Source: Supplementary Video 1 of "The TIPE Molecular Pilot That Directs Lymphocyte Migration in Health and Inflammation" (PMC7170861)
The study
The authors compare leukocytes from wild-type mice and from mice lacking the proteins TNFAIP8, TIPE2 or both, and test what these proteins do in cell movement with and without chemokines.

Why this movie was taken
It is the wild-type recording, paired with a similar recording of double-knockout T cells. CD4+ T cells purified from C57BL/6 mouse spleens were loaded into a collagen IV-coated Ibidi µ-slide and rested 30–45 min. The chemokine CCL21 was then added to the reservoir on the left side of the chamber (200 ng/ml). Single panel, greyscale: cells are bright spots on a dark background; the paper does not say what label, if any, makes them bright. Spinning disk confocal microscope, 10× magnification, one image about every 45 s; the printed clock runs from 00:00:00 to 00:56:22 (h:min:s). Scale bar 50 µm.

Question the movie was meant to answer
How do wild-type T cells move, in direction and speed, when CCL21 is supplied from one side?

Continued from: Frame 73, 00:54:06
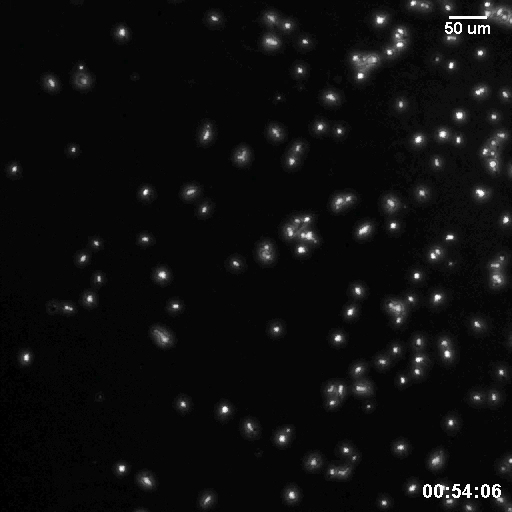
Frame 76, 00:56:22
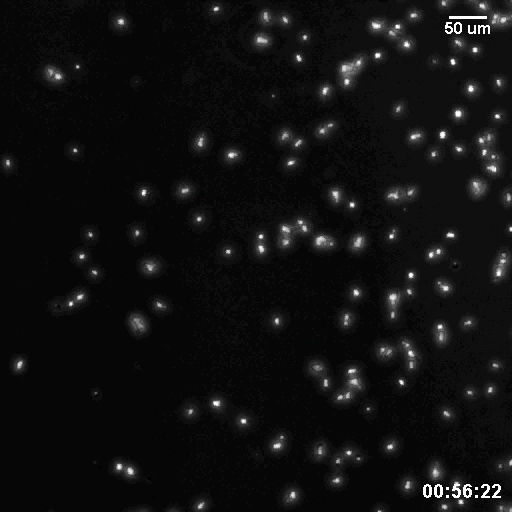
The T cells end the recording still crawling, with contacts forming and breaking and CCL21 steering still partial. The fastest clear run belongs to the dense-side cell that had just restarted: it covers about 48 µm (21 µm/min) obliquely toward the source, turns increasingly across the gradient and nears a cell just released from a cluster that broke up within 45 s. Near the reservoir, the mottled body that left the arch advances about 36 µm at a steady 16 µm/min; it has now gained about 265 µm toward the source in 22 min without splitting. Another cell retreats about 14 µm.

Closest to CCL21, a mottled body leaves a small cell almost in place, runs about 30 µm and merges with the cell ahead. Two other reservoir-side cells also catch slow neighbours, so directed advance itself builds contacts. The mid-field assembly stretches and releases a mottled body away from the source, again fitting weak adhesion.

Over 56 min, wild-type cells thus kept up steady motility with a net approach to CCL21 of about 1.6 µm/min, roughly a third of their speed. Some cells hold position throughout, so stage drift does not explain it, but a no-gradient control would still be needed to credit CCR7.

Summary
Wild-type CD4+ T cells on collagen IV crawled throughout the recording. In other work, CCL21 acts through CCR7–Gi, PI3K and Rac to build an actin-rich front while RhoA–myosin contracts the rear; TNFAIP8 and TIPE2 are thought to help keep the front confined. None of these molecules is visible here. Cells were mostly compact at 00:00:00 but already displaced within 45 s. Most then moved at about 3–8 µm/min (median near 5), with short runs of 14–21 µm/min by about a dozen cells. The net approach to CCL21 was present from the start, continued to the end and was somewhat more consistent in the half nearest the source, most clearly at 00:22:32 and after 00:48:51. Some fast cells kept a wrong heading for minutes (one from 00:00:00 to about 00:12, another around 00:12–00:19), others turned. One large cell or tight group first retreated, turned near 00:17, passed through an arched assembly at 00:31:33 and then held its course toward the source to the end. Contacts turned over constantly: the arch scattered within minutes, and a crescent formed by 00:48:51 had loosened by 00:51:06. Motility was thus sustained, steering partial but real, and clustering largely reversible.

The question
The cells move individually, with a median speed of about 5 µm/min and a net approach of about 1.6 µm/min; about four in five of those followed for at least 15 min end nearer the source. Steps toward the source outnumber retreats by roughly 4 to 1 in the reservoir half and 2.5 to 1 on the dense side. Fast runs share the bias: about 47% of those above 12 µm/min point within 45° of the source and 12% directly away (a quarter each expected by chance). Cells do not visibly pile up near the reservoir, but detected cells in the band just behind mid-field rise from about 29 to 47, as if the edge of the dense population advanced. The paired double-knockout recording gives similar speed (about 5.5 µm/min) with no clear net approach (about 0.2 µm/min, range including zero), which fits a steering role for TNFAIP8 and TIPE2; it is one sparser field with a different starting distribution. The gradient is unseen and there is no CCL21-free control, so CCR7 guidance is not proven.

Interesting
First, fast runs come in bursts from a few cells that pause and restart (00:34:34, 00:39:04, 00:54:06). Contact does not seem to be the switch: speed hardly depends on how near the closest neighbour is, and rises only slightly after separations. Human naive CD4+ T cells on ICAM-1 crawl at about 14 µm/min when attached but move at about 6 µm/min when detached (PMC10562802), so intermittent attachment could explain two speeds here. Confidence is low; interference reflection microscopy would test it.

Second, directed movement itself may build clusters, as advancing cells catch slow ones (00:36:49, 00:48:51, 00:56:22). Confidence is moderate for catching up, low for adhesion. Compare contact frequency and duration with simulations of non-adhesive cells at the same density and speeds, with and without LFA-1 blockade.

Third, the slowest cells creep toward the source at about 0.5 µm/min, while a few, including one near the reservoir, stay within a few micrometres for 56 min. Stage drift is therefore excluded, but slow flow acting on loosely attached cells could supply part of the bias, probably no more than a third. Inert beads would measure it; viability and CCR7 staining would classify the slow cells.

